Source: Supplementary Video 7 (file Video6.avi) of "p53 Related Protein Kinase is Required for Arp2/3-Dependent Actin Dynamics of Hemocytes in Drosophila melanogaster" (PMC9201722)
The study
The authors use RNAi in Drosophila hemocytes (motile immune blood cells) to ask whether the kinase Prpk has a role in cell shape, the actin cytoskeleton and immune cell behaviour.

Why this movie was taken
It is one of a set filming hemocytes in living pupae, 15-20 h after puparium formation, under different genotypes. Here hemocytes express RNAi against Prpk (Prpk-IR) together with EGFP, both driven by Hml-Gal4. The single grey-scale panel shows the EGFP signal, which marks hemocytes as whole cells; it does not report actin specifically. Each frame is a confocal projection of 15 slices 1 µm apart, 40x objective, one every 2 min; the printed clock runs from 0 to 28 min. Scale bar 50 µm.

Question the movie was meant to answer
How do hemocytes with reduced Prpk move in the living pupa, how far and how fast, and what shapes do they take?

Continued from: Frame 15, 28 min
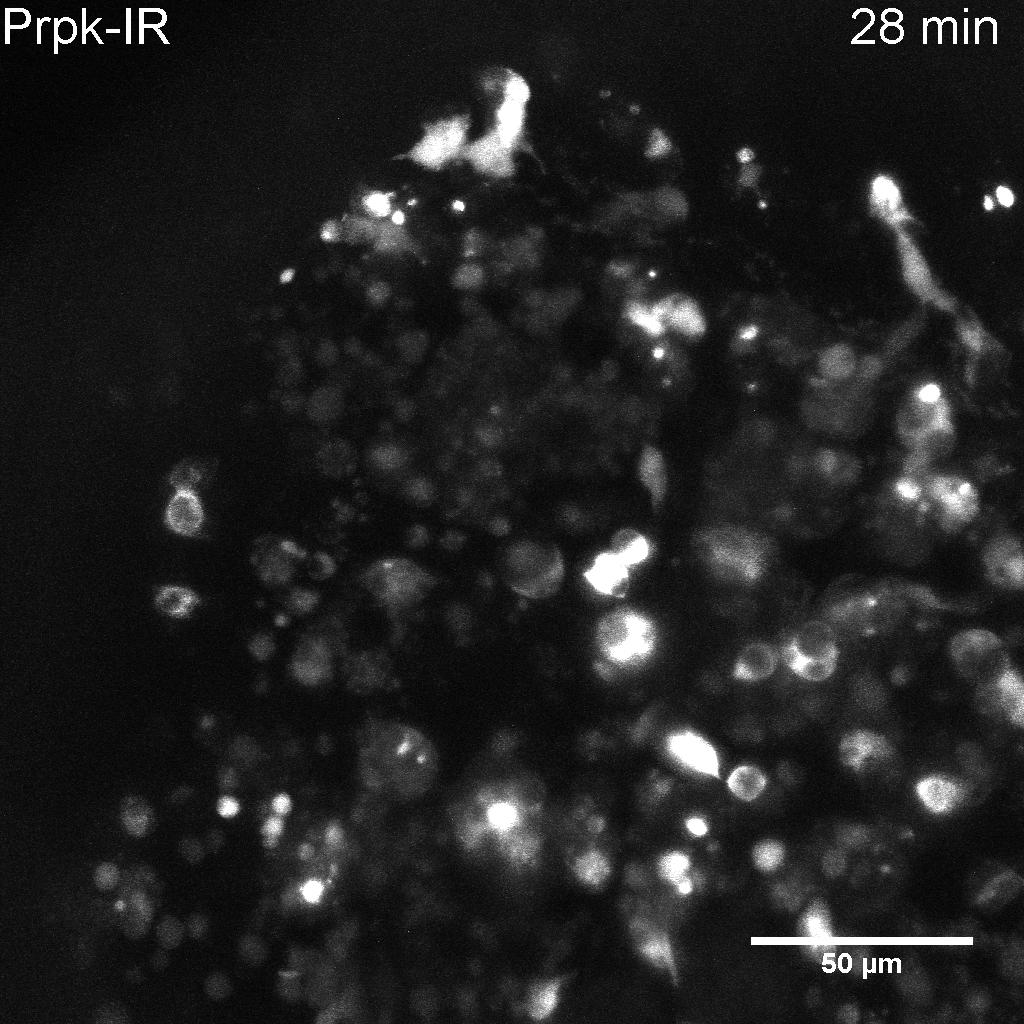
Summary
Pupal hemocytes normally move by extending actin-rich protrusions, adhering and contracting the rear; EGFP reports their outlines only. Under Prpk RNAi, most cells reshape without travelling far. From 0 to 8 min, the marginal cells become angular and the brightest one starts outward. From 8 to 16 min, contraction dominates: the joined spindle cells lose their outer process and two marginal cells leave thin threads. From 12 to 20 min, a few bodies slide forward along processes. By 28 min, the lower spindle cell has lengthened back into the strands tying it to its neighbour.

Four cells make clear net progress. The cell beneath the margin covers about 14 µm, nearly all between 10 and 22 min. The brightest marginal cell moves about 11 µm outward over the whole movie. The comma-shaped cell, later the small spindle, moves about 9 µm by 20 min and then stalls. A cell low in the tissue moves about 10 µm from 8 to 28 min, with a pause from 16 to 20 min.

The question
The movie answers how these cells move. Most Prpk-depleted hemocytes shift only a few micrometres in 28 min, with about 1 µm of tissue drift. The best travellers average about 0.3-0.5 µm/min over the movie, with bursts of 1-2 µm/min. Shapes include round, ring-shaped, angular and spindle cells, some with threads; broad lamellae are rare, though dim ones could be missed.

The matching control movie, one pupa at the same interval, looks livelier. Its hemocytes are densely packed, many hold dark vacuoles, and several carry long processes with branched, spiky tips. After whole-tissue drift is subtracted, bright control cells shift a median of about 6 µm in 28 min, against about 2 µm here. Ring-like interiors are common in the control, so they are not a sign of Prpk loss. The difference fits slower movement and sparser protrusions under Prpk RNAi, but with one pupa each, different cell density, many dim globules here and motion in depth lost in projection, it is suggestive only. The 2 and 6 µm values also underestimate cells that change shape as they travel.

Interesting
1. A vacuolated spindle near the ring-shaped cells shortens from about 20 to 10 µm between 0 and 28 min, mainly by drawing in one end. The retraction is clear; its cause is not. It could be rear contraction without renewed protrusion, or rounding before death. Imaging myosin and a caspase reporter, with control cells, would separate these.

2. The spindle cells' strands persist from 16 to 24 min and their path is taken up by a cell body at 28 min. They may be adhesive tracks or cell bridges. I am fairly sure of the reoccupation, less of the mechanism. Labelling integrin or talin, and cutting strands by laser, would test whether they carry tension; photoactivated GFP would test for cytoplasmic continuity.

3. A bright cell near the vacuolated spindle gains a dark interior from about 12 min; it is clearest near 20 min and shallower, but still present, at 28 min. It may be a phagosome or macropinosome forming, or an existing vacuole turning or rising into view, so confidence is low. Single optical slices with membrane, nuclear and lysosomal markers would decide.

